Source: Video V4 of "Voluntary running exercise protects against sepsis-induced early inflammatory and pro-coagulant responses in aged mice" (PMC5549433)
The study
The authors induce sepsis in 22-month-old male C57BL/6 mice by injecting fecal slurry (3.75 g/kg) into the peritoneum, and test whether earlier voluntary wheel running changes inflammatory and coagulation-related responses, including capillary plugging in skeletal muscle.

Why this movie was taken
It is the example for the septic + exercise group; companion videos show control, control + exercise and septic mice. Exercised mice had wheels from 20 to 22 months, with running and rest days alternated. The right extensor digitorum longus (EDL) muscle of an anaesthetised mouse was exposed, covered with a glass coverslip and imaged about 7 h after injection by intravital microscopy, epi-illuminated through a green filter. No fluorescent marker is described; capillaries are judged by their red blood cells. The camera was rotated so most capillaries run horizontally, along the muscle fibres. Focus could be gently shifted during viewing. Single grey panel, field width 835 µm; the printed timer runs from about 29.8 to 50.3 s.

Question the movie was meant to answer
In which capillaries, if any, are red blood cells moving or stationary, and where in the field?

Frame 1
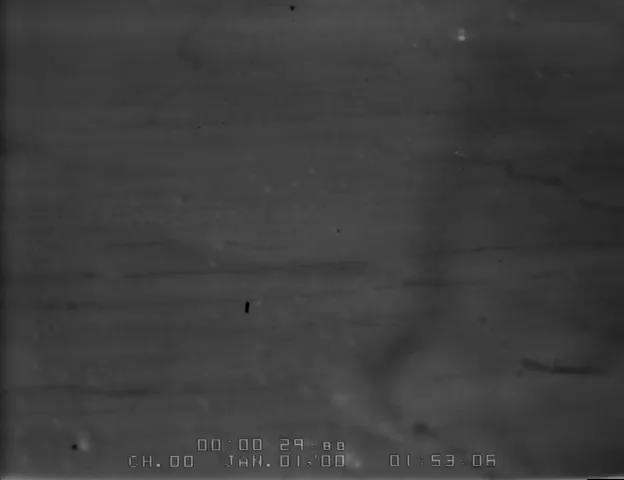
The extensor digitorum longus is fed by capillaries that run between and parallel to its long fibres, each barely wide enough for red blood cells to pass in single file. Arterioles supply this bed and venules drain it, so red cells normally stream through and unload oxygen along the fibres. Haemoglobin absorbs green light, so red cells make the vessels dark without any label, while plasma gaps are nearly invisible.

In other septic rodent muscle, some capillaries stop flowing. Platelet adhesion, microthrombi, activated endothelium and stiffened red cells have all been implicated. This experiment asks whether two months of running leaves an aged mouse's capillaries better able to stay open about 7 h after fecal slurry injection.

At this moment, red cells occupy several thin capillary segments aligned with the fibres, on both sides of a broad, blurred, curving band that is probably a larger vessel, perhaps a venule, below the focal plane. Many segments are faint or broken, which could mean sparse red cells, plasma gaps or capillaries leaving focus. A dark, well-filled segment might hold packed, stalled cells or a dense moving column. A single frame cannot separate these; the test is whether the dark pattern shifts along each capillary or stays fixed.

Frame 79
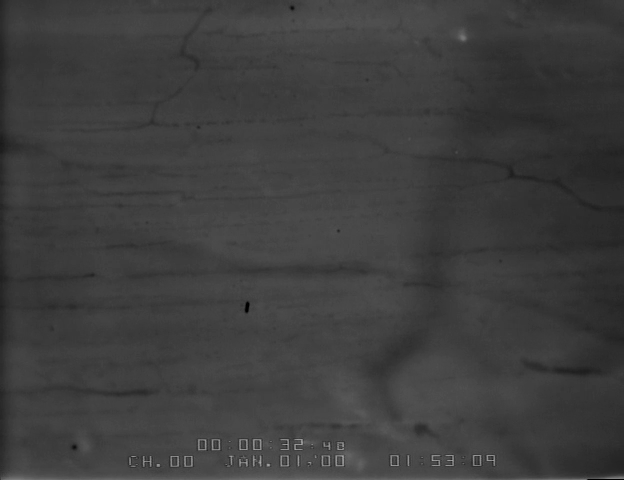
Red cells stream through a central group of parallel capillaries, while other filled capillaries hold still. Focus shifts over roughly the first 1.3 s and brings these vessels into view, so this is not refilling or reopening. A winding connecting vessel crosses the fibres and joins one capillary at a junction. Another connecting vessel branches on the far side of the broad, still blurred band.

Once focus settles, cells and plasma gaps in the central group travel away from the band at roughly 20-35 µm/s. In the connecting vessel beyond the band they travel toward it at about 50 µm/s. It divides in the direction of flow, so it is probably a small feeding vessel.

Beyond the first junction, red cells form a beaded row, probably single cells separated by plasma. The row looks like flow, yet each bead keeps its place, so its cells are probably stalled. The short, dark segment beyond the blurred vessel's bend also keeps its outline and ends, although a dense, featureless moving column could look equally constant.

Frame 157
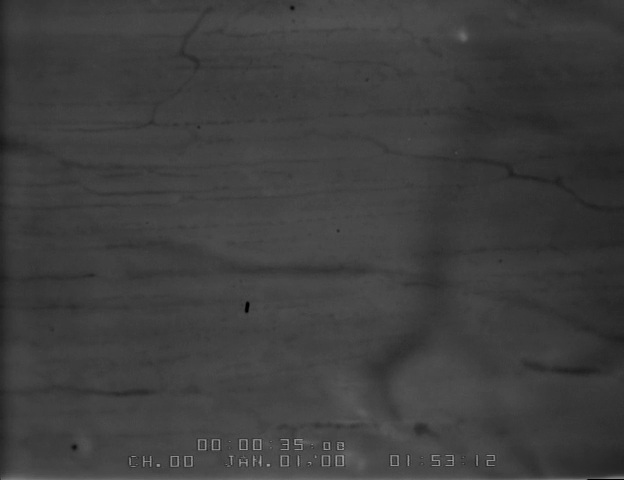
Red cells keep streaming through the central parallel capillaries, but the beaded row beyond the first junction is not moving. Its cells and plasma gaps keep the same order and spacing over these 2.6 s. In the central group, single gaps can be followed, and they travel away from the broad vessel at roughly 20-35 µm/s, so direction and speed are readable. Resting rat muscle of this type averages about 150 µm/s (PMC7064932), so this flow is slow, although species and preparation differ.

Elsewhere red cells barely creep. On the near side of the first junction, a capillary carries cells away from the junction at about 5-10 µm/s, probably supplied by the winding vessel. Just past the end of the dark stretch in the lower part of the muscle, faint beads creep toward the broad vessel at about 3 µm/s.

That dark stretch itself and the short segment past the blurred vessel's bend keep the same outline and ends. Flow is therefore failing patchily; the cause, such as a microthrombus or low driving pressure, cannot be seen here.

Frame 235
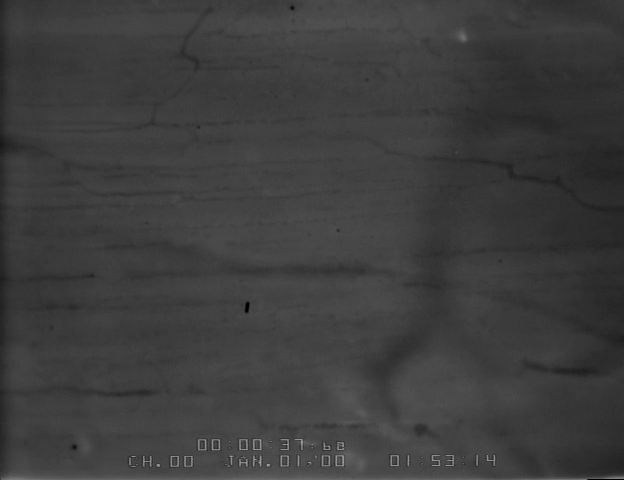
Red cells still flow only in some capillaries: the central group streams on, while the row beyond the first junction and several lower segments stay stalled. Focus dips deeper between about 35.6 and 36.4 s and then returns, so the fading of the superficial capillaries and the sharpening of the broad vessel are not changes in perfusion. The dip shows a deeper vessel, running along the fibres, that meets or crosses the broad one and continues beyond it. This supports a larger feeding or draining vessel beneath the capillaries, but its flow direction is unreadable.

A plasma gap in the connecting vessel crosses the broad band and reaches the branch point on its near side by about 37.4 s, at nearly 40 µm/s. It moves steadily through the focus dip, which defocus could not produce. Once focus returns, the row beyond the first junction carries the same beads and gaps as before. The short segment past the bend, the lower dark stretch and a third segment above it also return with the same ends, so stalled cells are probable in all four.

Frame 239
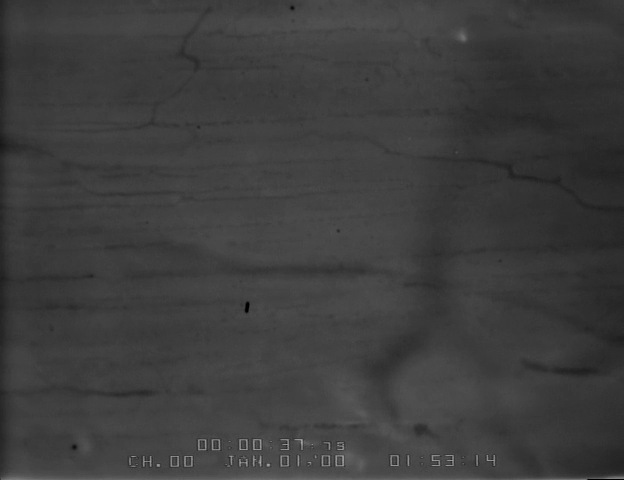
Nothing visibly changes in perfusion over these 0.15 s. At the 20-40 µm/s seen in the flowing central capillaries, red cells would advance only about 3-6 µm, about one cell diameter or less, so little rearrangement is expected. Beyond the first junction, the cells and plasma gaps keep their positions; small differences in their sharpness come from slight refocusing, which also dims the winding connecting vessel.

The dark segment past the broad vessel's bend keeps its ends and a small internal pale gap. A plasma gap in a moving column would have shifted over the preceding seconds, so stalled red cells are the better reading, although the gap could be a kink or a fixed overlap. The lower dark stretch on the opposite side is also unchanged. The third segment ends at a dark speck that might not be blood, so its end alone is weaker evidence, but the paler marks along it hold still too.

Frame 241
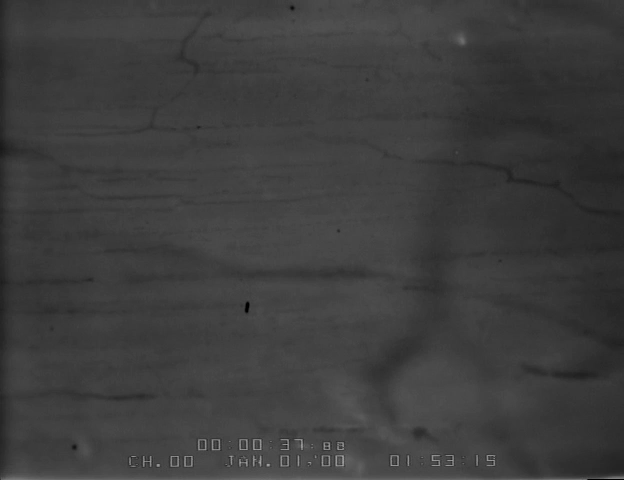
The whole muscle lurches sideways across its fibres by roughly 5 µm in less than 0.1 s. Capillaries, the broad deep vessel and the dark segments all shift together, while the specks on the optics or coverslip stay put. The muscle otherwise sways by less than about 1 µm, about twice a second, probably with breathing. The lurch is several times larger, so a focus or stage adjustment, or a muscle twitch, fits better than an ordinary breath.

Because the shift runs across the capillaries, it should not be mistaken for flow along them. The dark segment past the broad vessel's bend and the lower dark stretch on the opposite side keep nearly the same ends along their own axes, so both still look stalled. Beyond the first junction, the same cells and gaps simply blur and slide beneath a fixed speck.

The third segment's dark end moves with the tissue, unlike the fixed specks, so it probably belongs to the vessel, and stalling there remains probable.

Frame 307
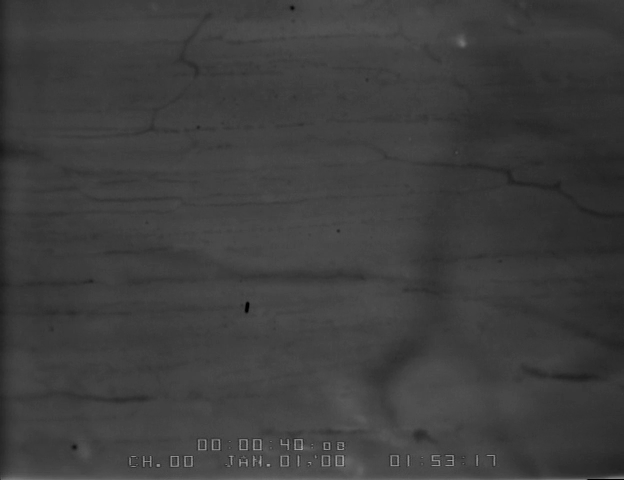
Red cells continue to stream through the central capillaries while the row beyond the first junction and the lower suspect segments stay put. A plasma gap that reached the near-side branch of the connecting vessel now travels on into one of the parallel capillaries, at nearly 40 µm/s. This shows that the connecting vessel supplies that capillary. The finely beaded capillary in the centre, beside the broad vessel, also advances, at about 20-25 µm/s and in the same direction, away from the band. In the row beyond the first junction, by contrast, the dashes and gaps keep the same order throughout; sharper focus only makes them clearer.

The tissue shifts about 3 µm further across its fibres within 0.4 s, in the same direction as the lurch, and then stays there. It does not rebound, which suits repositioning or settling better than a breath.

The dark segment past the broad vessel's bend, the lower dark stretch on the opposite side and the third segment above it keep nearly the same ends. Stalling remains the best reading, although evenly filled moving columns are not fully excluded.

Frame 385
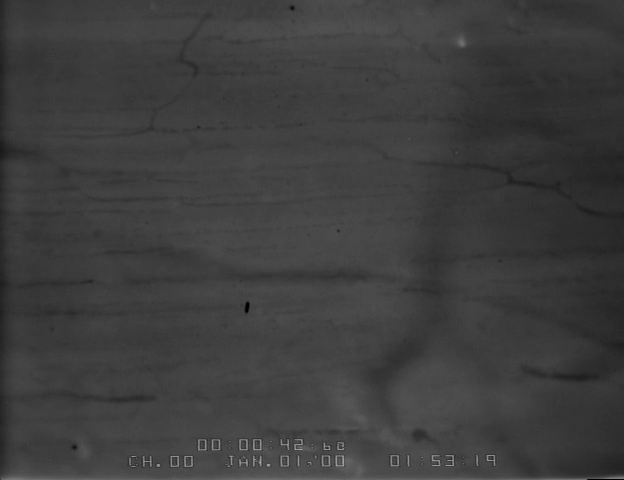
Red cells move through the connecting vessel beyond the broad band and on into the central capillaries. At 40.0 s this vessel carried a nearly continuous dark column. By 42.6 s it has pale stretches on the near side of the band and, further upstream, beyond its second kink. These are plasma gaps between trains of red cells: each slides along the vessel toward and across the band, at about 50 µm/s in the trunk and more slowly past the branches. Dividing one column between branches probably explains much of that slowing. Near the end of the interval, another plasma gap enters the stepped capillary of the central group, further along in the same direction.

The row beyond the first junction keeps the same dashes and gaps, so its cells are stalled rather than rearranging.

The segment past the broad vessel's bend, the lower dark stretch on the opposite side and the third segment above it still keep their ends. Over more than 10 s, plasma gaps would probably have broken up a moving column, so stalled red cells are the better reading. Stalling lies beside capillaries that still flow; its cause remains unseen.

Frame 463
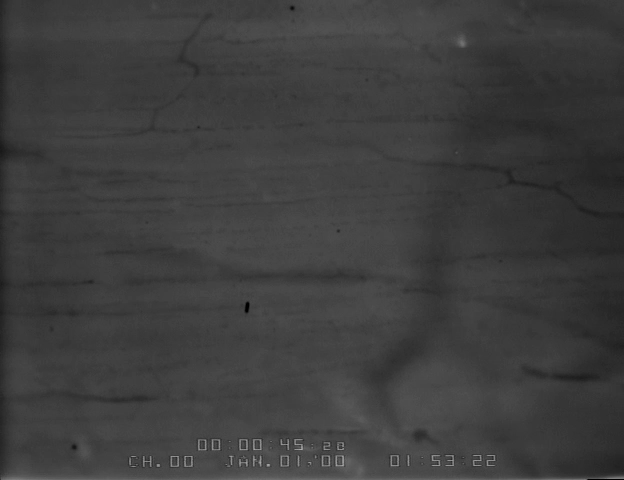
Red cells keep moving through the connecting vessel beyond the broad band and through the central capillaries, with no sign that flow stops or spreads to new segments. The plasma gap seen beyond the second kink has moved on toward the band. The stretch on the near side of the band is filled again by 45.2 s as the next train arrives, although slight refocusing also softens the branch there. In the stepped capillary of the central group, a plasma gap advances by about 60 µm in these 2.6 s, or 22 µm/s. This capillary had run at roughly 10-20 µm/s earlier, so its flow is probably picking up a little.

In the row beyond the first junction, dashes and gaps hold their places. The dark spot partway along this row is a fixed speck on the optics that the tissue slid beneath, not a lingering cell.

The segment past the broad vessel's bend, the lower dark stretch on the opposite side and the third segment still keep their ends. Another 2.6 s without displacement favours stalled red cells beside flowing neighbours, but shows no cause.

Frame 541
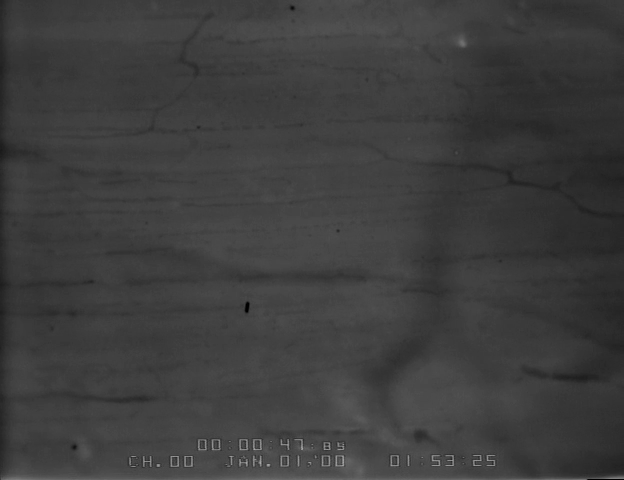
Flow remains patchy: red cells keep streaming through the central capillaries, while the stalled segments show no sign of clearing. The stepped capillary of the central group now runs at about 25-30 µm/s. One plasma gap reaches its far part and another enters behind it, so its supply has strengthened modestly during the recording. The fine row of separate cells in the centre, beside the broad vessel, also keeps advancing, at about 20-25 µm/s. Focus has sharpened on the superficial vessels since 45.2 s, so the added detail, including small side branches, is not recruitment of new capillaries. The same sharpening makes the dashes beyond the first junction look darker, but they are the same dashes in the same places.

The segment past the broad vessel's bend keeps its internal pale gap and nearly the same ends. The lower dark stretch on the opposite side and the third segment also stay in place, which again favours stalled red cells. A short capillary crossing the broad vessel keeps its dark part too, with a thin tail that varies with focus, and shows no passing cells.

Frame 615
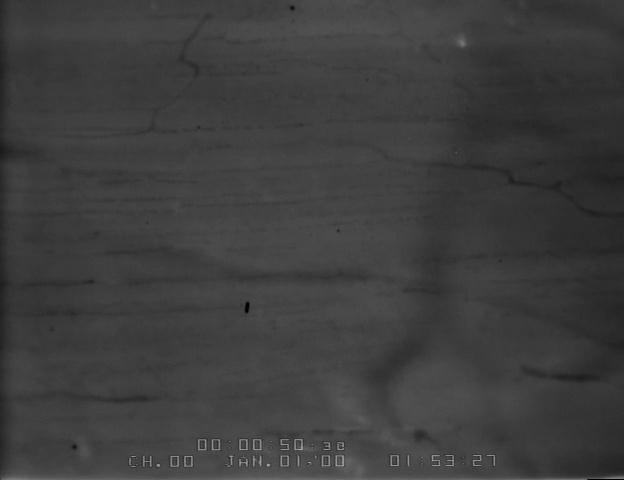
Red cells are still streaming through the central parallel capillaries as the recording ends, while filled capillaries on both sides of that group remain stalled. The stepped capillary still runs at close to 30 µm/s, with a plasma gap crossing its length. Beyond the first junction, the dashes and plasma gaps finish in the same order and places, so this row is stalled rather than flowing. The dark spot partway along it and the one at its far end are fixed specks, not blood. Slight refocusing in the last frames changes the sharpness of fine branches without altering perfusion.

The segment past the broad vessel's bend, the lower dark stretch on the opposite side and the third segment keep nearly the same ends. Just beyond the end of the dark stretch, faint beads still creep toward the broad vessel at about 5 µm/s, probably joining from a fine side branch there. Packed red cells stalled through this 20 s recording remain the best reading for the dark segments. The mechanism is still unseen, and one exercised septic mouse cannot show whether running protected flow.

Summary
Arterioles feed capillaries running along the extensor digitorum longus fibres, and venules drain them; haemoglobin makes red cells dark in green light. Between 29.8 and about 31.1 s, focus reveals more blood-filled capillaries, so they are not reopening. From then to 50.3 s, red cells and plasma gaps stream through a central group of parallel capillaries at roughly 20-40 µm/s, slower than the 150 µm/s average of resting rat muscle (PMC7064932). A connecting vessel beyond the broad deep vessel supplies at least part of this group, at about 50 µm/s, and its plasma gaps can be followed across the broad band into a capillary. A stepped capillary speeds up modestly, from about 10-20 to 25-30 µm/s. The beaded row beyond the first junction keeps its pattern throughout, so it is stalled, as probably are several darker segments. At 37.8 s the muscle jumps across its fibres and stays displaced by roughly 7 µm, which suits repositioning or settling better than a breath. No stall visibly clears or spreads.

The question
The movie answers this for the capillaries in focus. Red cells move in about six or seven capillaries: the central parallel group, from the connecting vessel's branches to the near side of the muscle, and a faint capillary just across the beaded row. All flow the same way, away from the broad vessel on its near side. Red cells are stationary in the beaded row (31.1-50.3 s) and in several filled capillaries further to either side of the group. They are probably stationary in the segment past the broad vessel's bend, the lower dark stretch and the third segment above it, although these darker columns have few internal marks. A few capillaries creep at 3-10 µm/s: one on the near side of the first junction, one beyond the lower dark stretch, and one at the lower edge. The winding vessel and the deep vessels cannot be classified. In the companion fields, most sharp capillaries flow in the control mouse and few in the septic mouse; one field each cannot show a protective effect of running.

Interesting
1. Flow survives in neighbouring capillaries, at least some sharing one supply, while filled capillaries beside them stand still. Sepsis is known for stopped capillaries close to well-perfused ones (PMC3224481). The failure might lie upstream, one feeding vessel at a time, rather than in each capillary. The pattern is clear, but the cause is a guess, and coverslip pressure could contribute. Tracing each stalled capillary to its arteriole, with a plasma dye, would test this.

2. The segment past the broad vessel's bend looks darker than many neighbouring capillaries and keeps an internal pale gap. It could hold packed red cells with a trapped plasma space or platelets; in septic mouse muscle, plugging involves platelet adhesion and microthrombi (PMC5618077). Persistence is fairly sure, but the contents are a guess. Labelled platelets and fibrin, with focal stacks, would separate these from a kink or overlap.

3. The beaded row holds single red cells, evenly separated by plasma, yet they do not move. Packing is therefore not required for a stall: a block or lost pressure difference at one end might simply freeze the cells in place. The stillness is well supported, but the site of the block is unknown. Following both ends of the row, with labelled platelets and a plasma tracer, would show whether plasma still seeps past.

